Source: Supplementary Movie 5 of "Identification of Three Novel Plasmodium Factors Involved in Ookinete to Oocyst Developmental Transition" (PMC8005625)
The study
The authors disrupt three genes in the rodent malaria parasite Plasmodium berghei, PIMMS01, PIMMS57 and PIMMS22, and examine the mutants at successive stages of development in the mosquito.

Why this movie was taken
It is part of an assay of ookinete motility, comparing knockouts with the parental line c507. Here the parasites are Δc57, with most of the PIMMS57 coding region replaced by a drug-resistance cassette. Ookinetes, described in the paper as crescent-shaped, were cultured in vitro for 24 h, embedded in Matrigel on a slide and filmed by time-lapse microscopy. There is one greyscale panel that looks like transmitted light, with no colour marker, clock or scale bar. The paper does not identify the other objects in the field. Timing is uncertain: the caption says 20 frames per s for 2 min, the methods say one frame every 5 s for 10 min; the file's 121 frames fit the methods.

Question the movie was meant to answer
Do Δc57 ookinetes move in Matrigel, and if so, how and how fast?

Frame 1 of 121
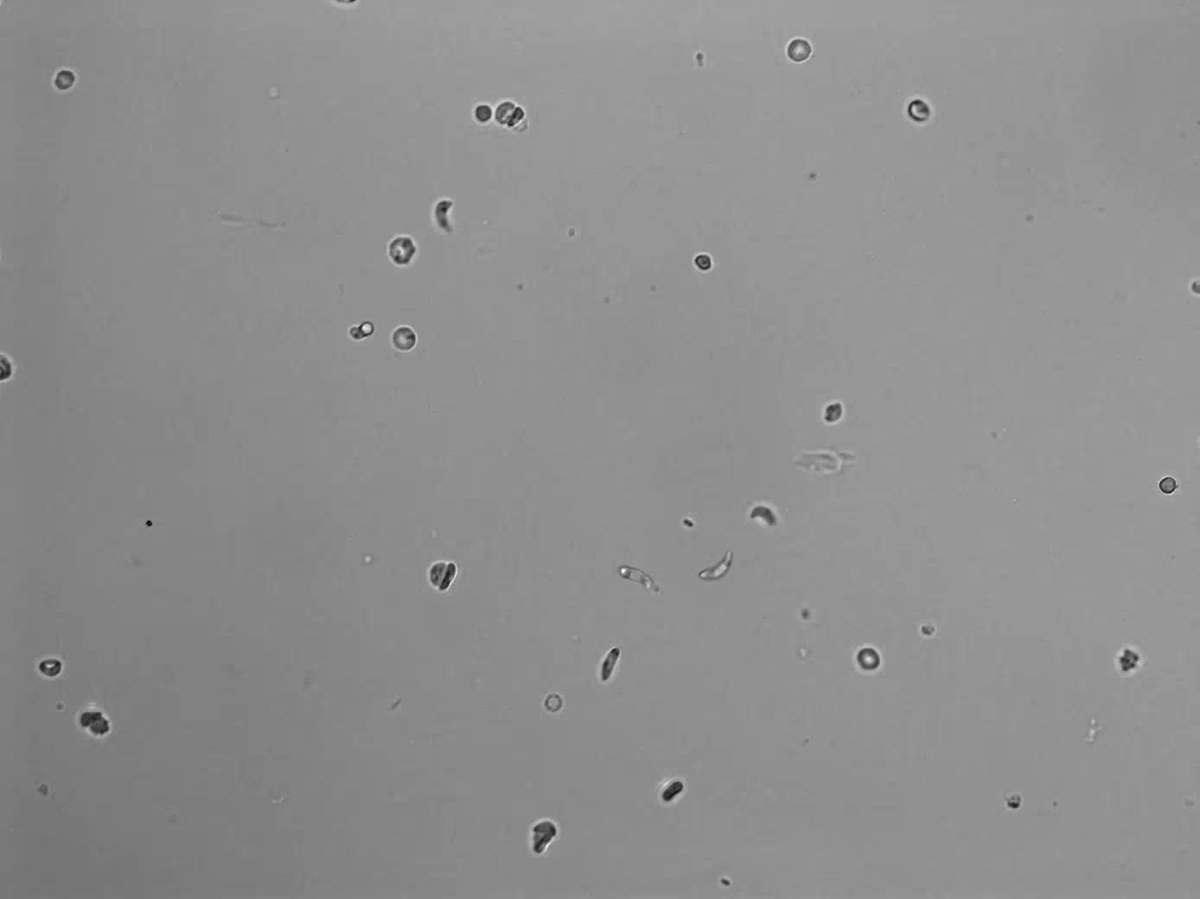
Ookinetes are the motile zygote-derived stage that must cross the mosquito midgut wall before becoming oocysts. In work on other *Plasmodium* ookinetes, they glide without cilia or crawling protrusions: surface adhesins such as CTRP grip the surroundings while actin and myosin A beneath the plasma membrane drive them rearward, pushing the cell forward. Curved, chiral ookinetes typically follow corkscrew paths in a 3D gel. Matrigel supplies that grip here, so the assay asks whether parasites lacking PIMMS57 can still build and run this machinery, separately from any later role in the mosquito.

Two slender, gently curved, translucent cells lying close together near the centre are the best ookinete candidates. Both are elongated and polarised, which suggests that Δc57 zygotes can reach an ookinete-like shape; one has a refractile body near its blunter end and a thin extension at the other, possibly adhering debris. The scattered discs and clumps are probably mouse red cells carried over from the blood culture, and the darker rods and crescents could be red cells seen edge-on or additional parasites. One frame cannot show gliding, or which end leads; the embedded red cells should serve as fixed landmarks for separating active movement from gel drift.

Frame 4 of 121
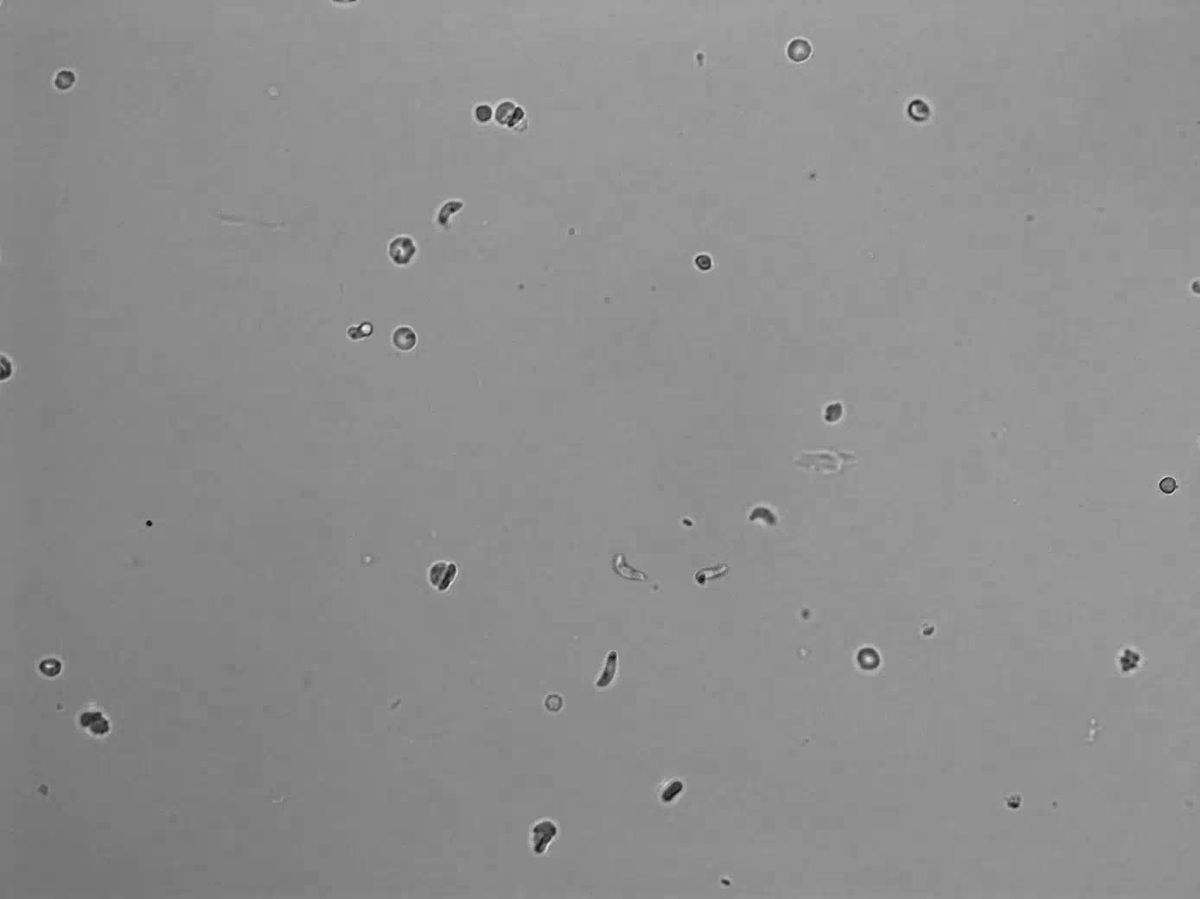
Δc57 ookinetes are actively moving, so losing PIMMS57 does not abolish the motor. Over about 15 s by the methods' timing, the left-hand translucent cell advances roughly a third of its length with its blunter, refractile end in front, and bends more sharply. The speck beyond its tail stays put, so it was debris rather than an extension of the cell. Its neighbour swings its narrow end around while shifting slightly, and a dark spot appears at its opposite end. Rotation or tilt through the focal plane probably explains this, as expected for a chiral cell turning on its axis in gel.

The dark rod below this pair and the crescent beside a round cell farther off also turn and shift, so both are better read as ookinetes than as edge-on red cells. Most round cells hold still, which argues against gel drift. The dark crescent near the centre barely changes. Sustained corkscrew gliding is not yet shown, only turning and short advances.

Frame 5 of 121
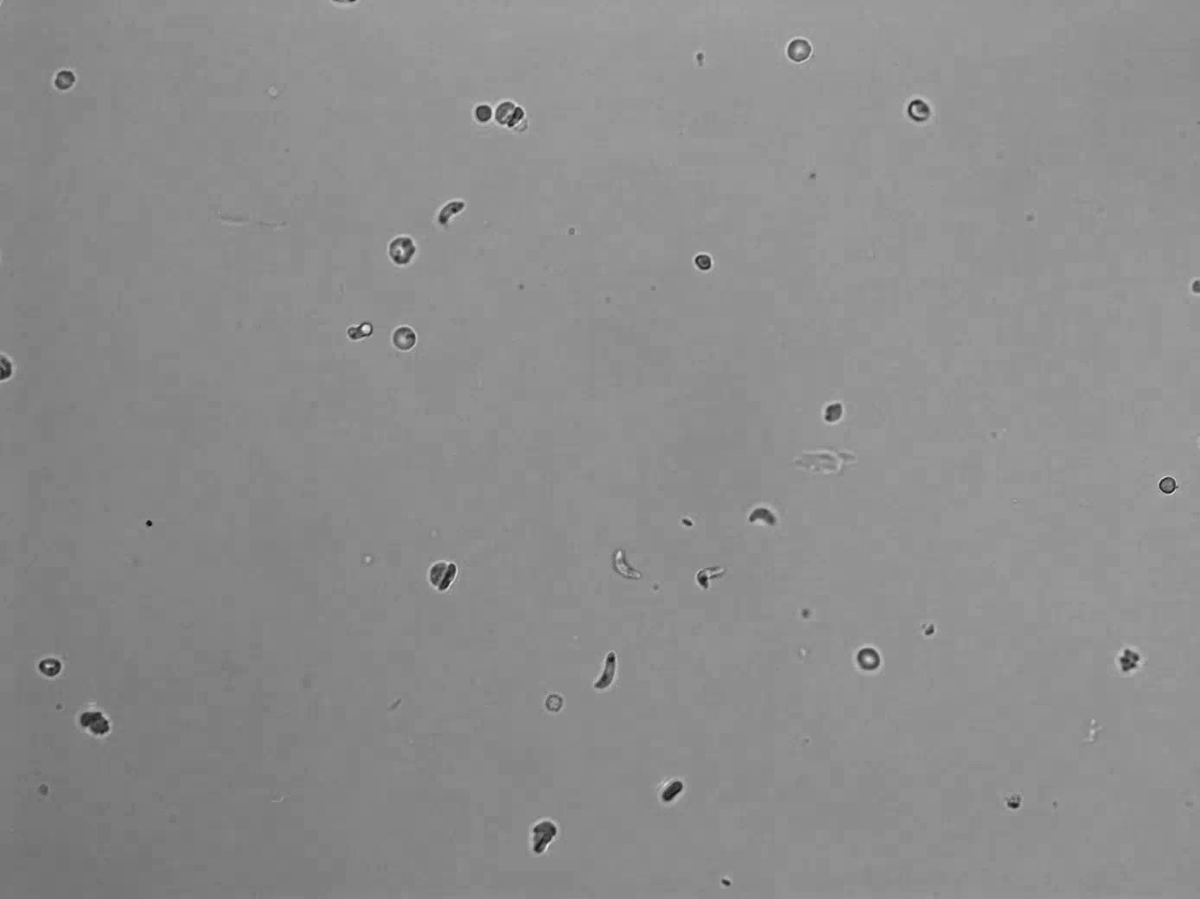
The moving Δc57 ookinetes keep gliding and turning, with no sign of the motor stalling. The left-hand translucent parasite again leads with its blunter end, and its tail follows by roughly a tenth of a body length in one interval. If that interval is 5 s and the cell is about 10 µm long, as is typical for *P. berghei* ookinetes, the speed is around 10 µm/min, though one step is too small to measure well.

Its neighbour barely travels but now looks hooked, with a larger dark wedge at one end. It is probably rolling so that part of its curved body lies at a different depth; true bending or an overlapping second cell remains possible. The dark rod slides slightly along its long axis, and the crescent beside the round cell extends away from it.

The round cells stay fixed, so these shifts are not gel drift. The dark crescent near the centre moves by only about a fiftieth of a body length, too little to call gliding from one step. A full corkscrew turn is still unseen.

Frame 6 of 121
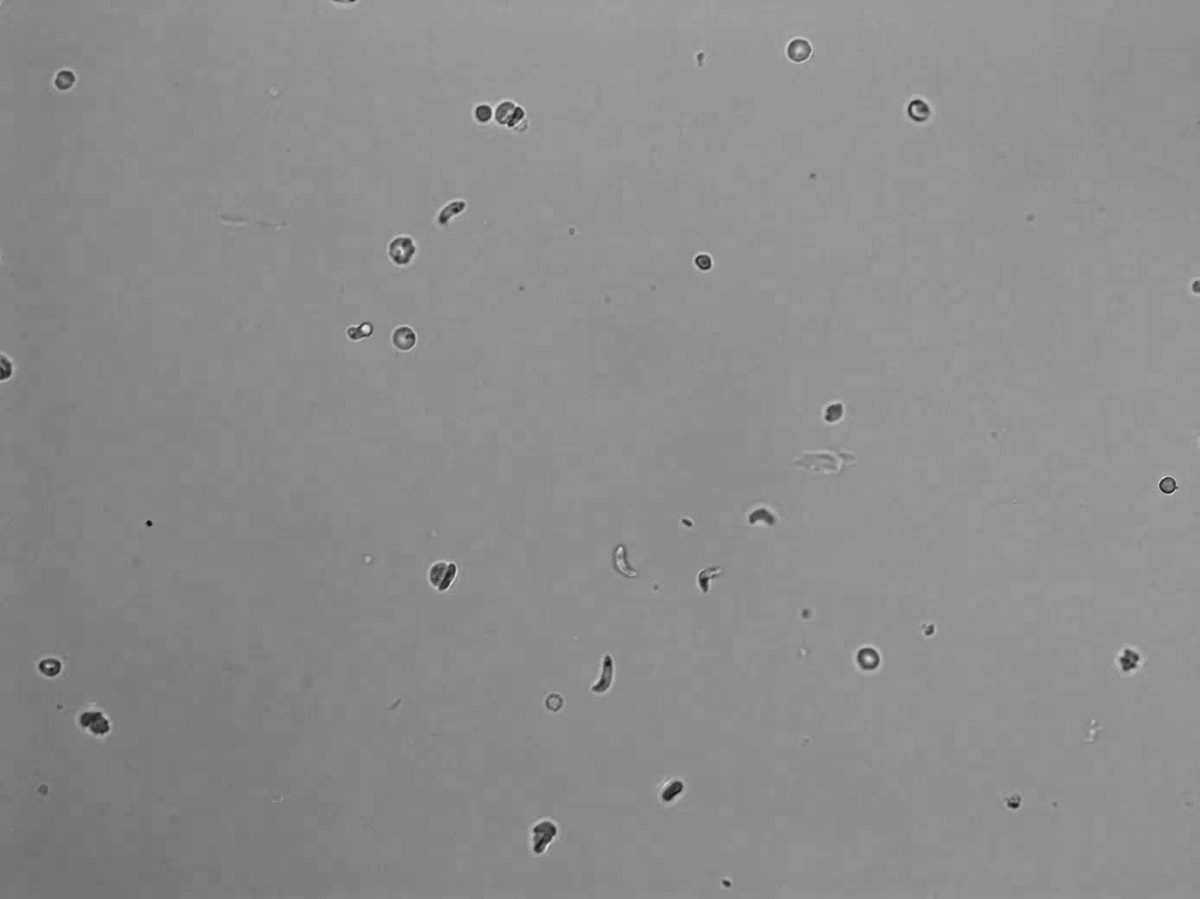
The Δc57 ookinetes continue to glide, and the hooked neighbour now shows some forward travel as well as rolling. Its dark arm lengthens away from the bend while its pale arm shortens by a similar small amount, as if one cell is feeding its body around a tight curve with the dark end leading. This makes a second, overlapping cell less likely. The dark and pale parts probably lie at different depths, as in a helical path, but tilting alone could still produce some of this change.

The left-hand translucent parasite again advances with its blunter end and draws its tail in behind, by roughly a tenth of a body length, close to its previous step. Such steady steps suggest a motor that is continuously engaged. The dark rod slides a little farther and curves more, probably by rolling, while the crescent beside the round cell edges away from it.

The round cells hold position, but the central dark crescent creeps by about 3% of a body length, in the same direction as in the last step. It is therefore slow to change rather than clearly immobile, and visible pace differs between parasites.

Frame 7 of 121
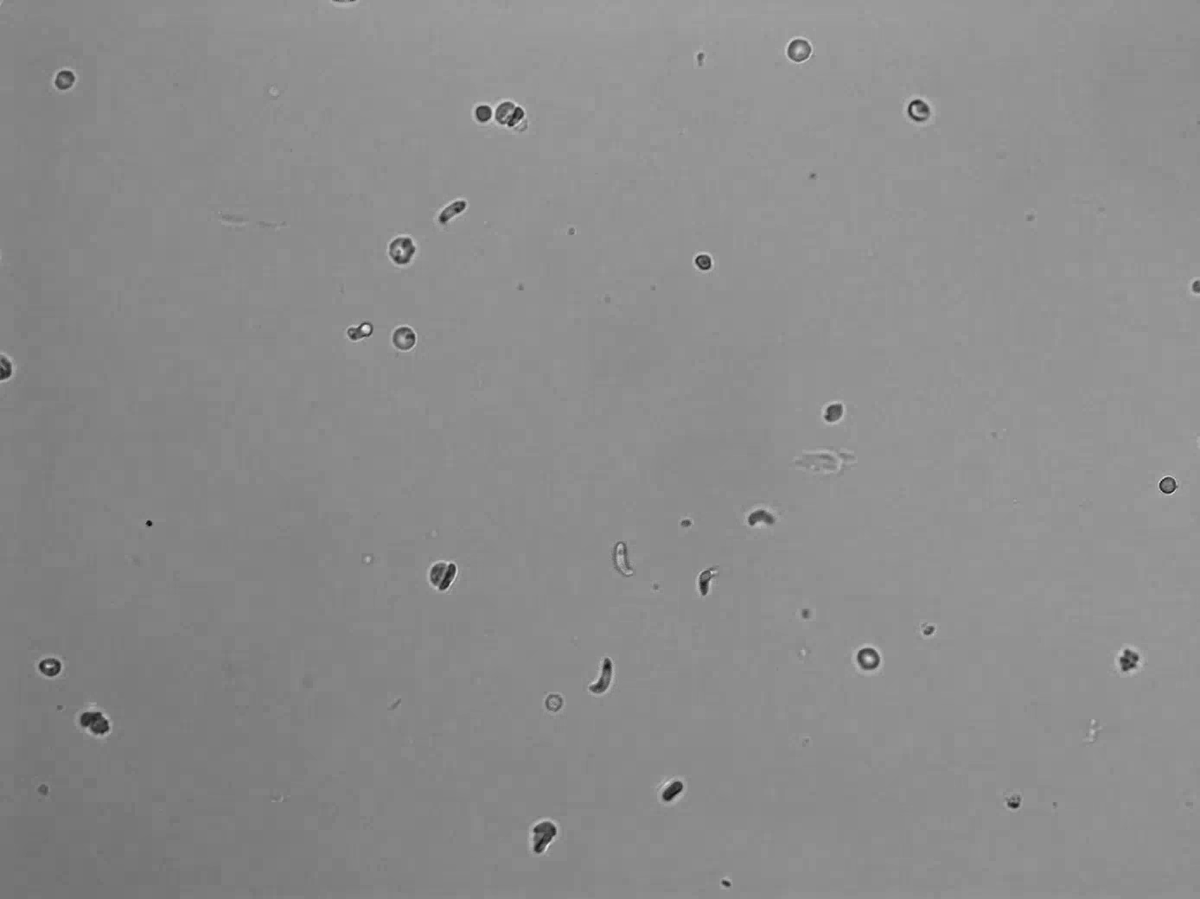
The motor of these Δc57 ookinetes keeps running, and the hooked parasite now gives the clearest sign of directed gliding. Its dark end pushes on by another small step while the pale arm shortens again, the same trade as in the last interval. Repeated progress in one direction favours a cell threading itself round a curve over simple tilting. Matrigel adhesion on the outer surface would have to hold at the bend while actomyosin drives the body past it, though that is inferred.

The translucent parasite also advances blunt end first, by roughly a tenth of its length, so its pace is little changed. The dark rod travels less, but its lower end hooks farther sideways, while the crescent beside the round cell looks straighter with little net shift. Both changes probably come from curved, fairly rigid bodies rolling about their long axes, although active flexing is possible.

Red cells elsewhere stay fixed, ruling out gel drift. No full helical turn is visible yet.

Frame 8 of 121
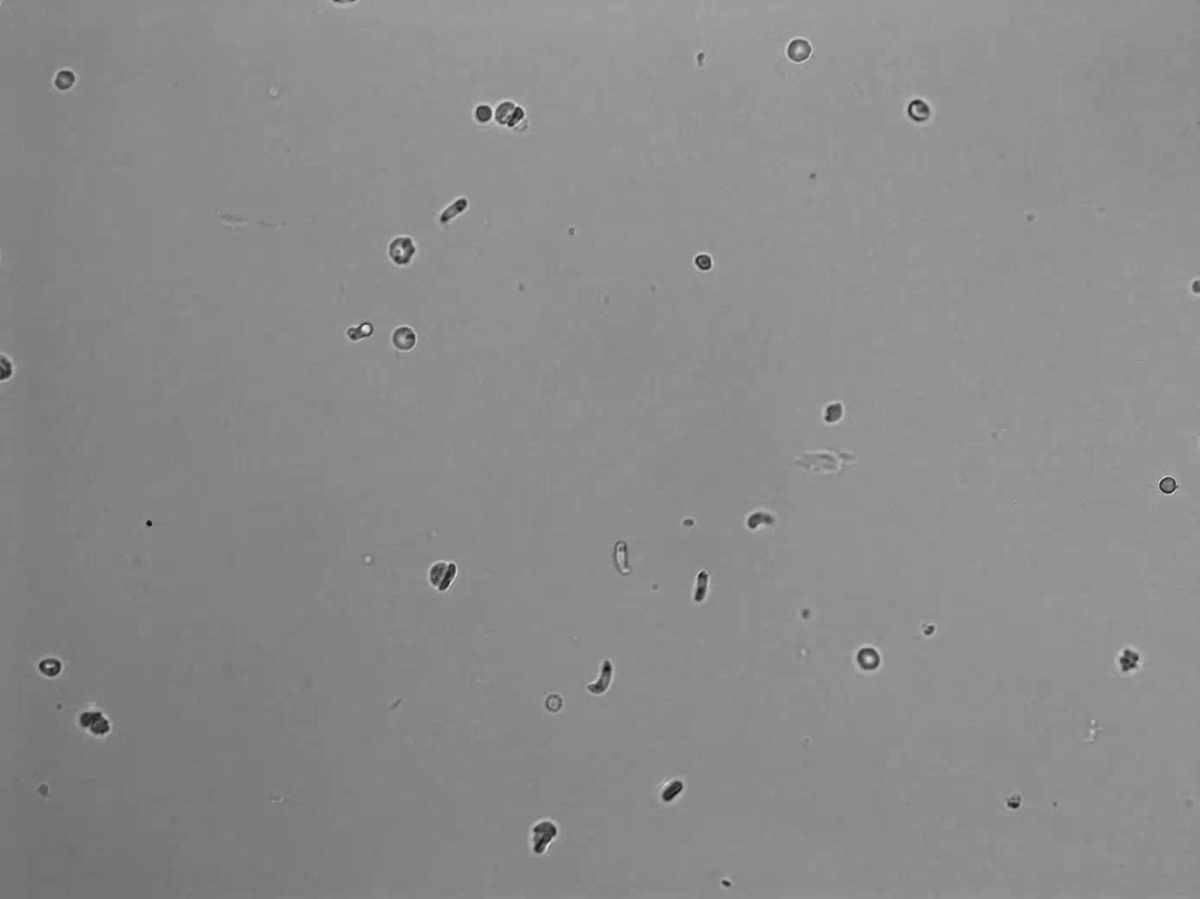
The hooked Δc57 ookinete has come out of its turn: its pale arm is gone, and the cell now lies as a single, almost straight dark rod whose leading end has advanced by roughly a fifth of a body length. This completes the trade between the two arms seen earlier and makes an overlapping second cell unlikely. The trailing part has probably been drawn into the same focal depth as the front, while the curved body has rolled until its bend is seen edge-on.

The translucent parasite pulls in its flared tail and straightens while its blunt front barely advances, so rolling dominates this step. The crescent beside the round cell also straightens and extends slightly away from it.

The central dark crescent, slow to change until now, turns from a symmetric arch into a lopsided comma with little net travel, so it is probably another live ookinete turning in place. Landmark red cells stay put. Turning and advance now look coupled, as corkscrew gliding predicts, but no repeated helix is visible.

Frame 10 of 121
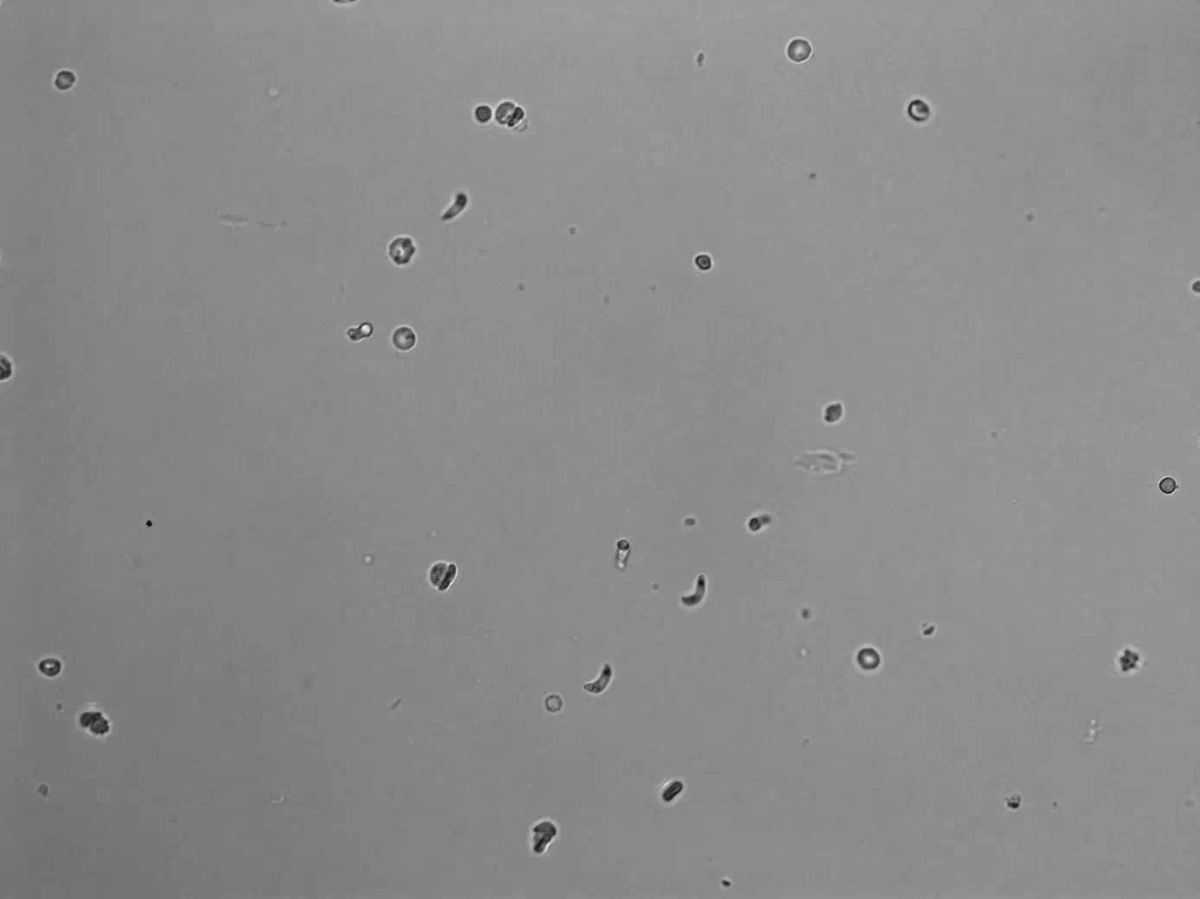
Several Δc57 ookinetes roll as they glide, which fits a rigid, curved cell boring a helical path. The formerly hooked parasite, an almost straight rod before, becomes a clear crescent over two steps, its lower end swinging sideways while the other end follows only slightly. This supports the edge-on reading: the cell probably kept its bend and rolled by roughly a quarter turn in about 10 s, though active flexing cannot be excluded. The parasite beside the round cell also goes from rod to crescent, and its broad end advances by roughly a fifth of a body length.

The translucent parasite shortens instead: its tail draws in while its front becomes a dark disc. The central crescent likewise becomes a dark disc with a paler tail. Both are probably tilting along the viewing axis, so movement in the image plane would underestimate their speed. The landmark red cells stay fixed. No complete, repeated helical turn is established yet.

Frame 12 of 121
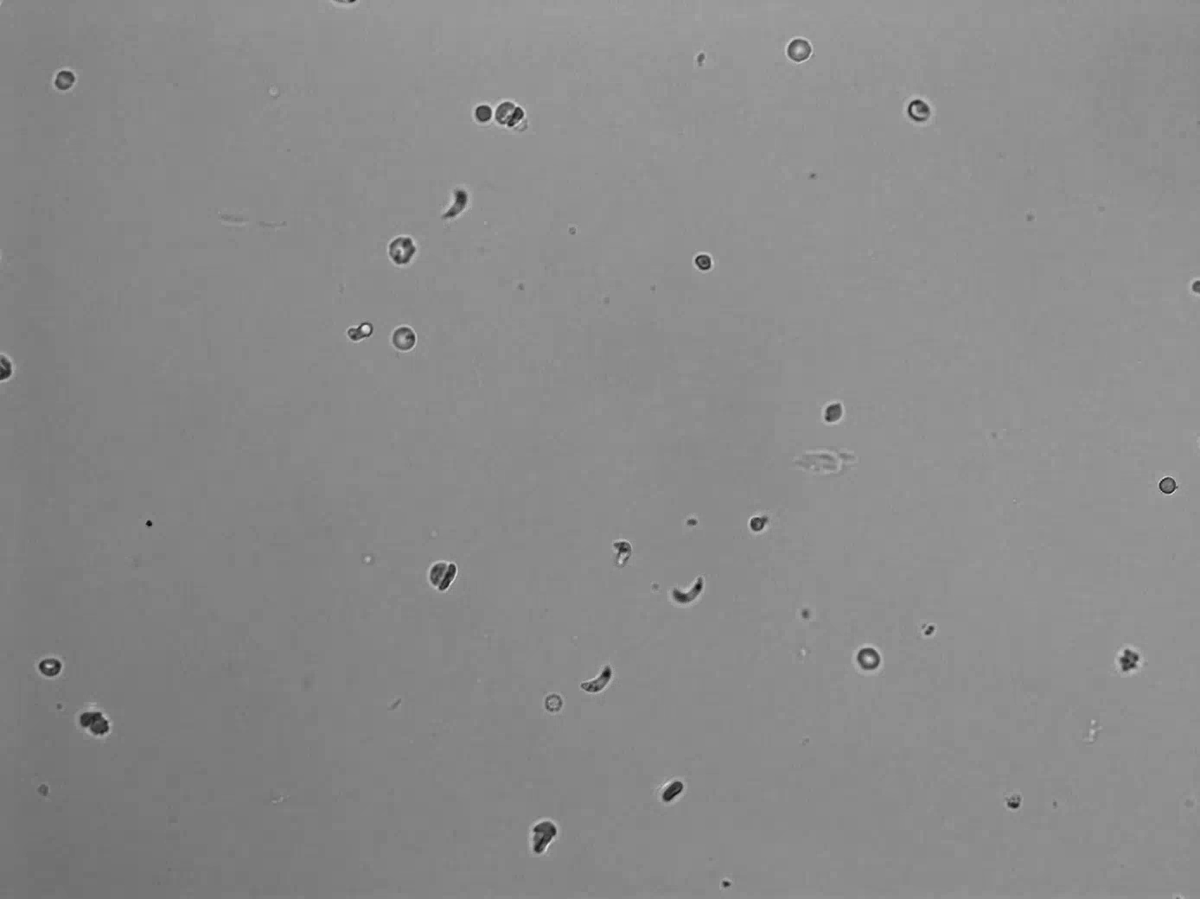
The Δc57 ookinetes combine forward gliding with turning, and the formerly hooked parasite now clearly changes heading. Its lower end swings outward and up by roughly a third of a body length over two steps, while the other end, marked by a dark granule, follows only slightly. The granule could be malaria pigment, or a part of the tail lying at another depth. The crescent keeps about the same end-to-end length, so it looks more like a fixed, curved shape being steered than a body flexing. The unequal movement of its ends suggests some rolling in depth rather than simple sliding along its own arc.

The translucent parasite's disc-like front opens into a sideways cap as its tail shortens, so that cell is probably tilting back out of its end-on view. The central ookinete does the reverse, its pale tail drawing in beside the disc, as if becoming more upright. The parasite beside the round cell advances only slightly, broad end first. Landmark red cells stay fixed, and no complete helical turn is established.

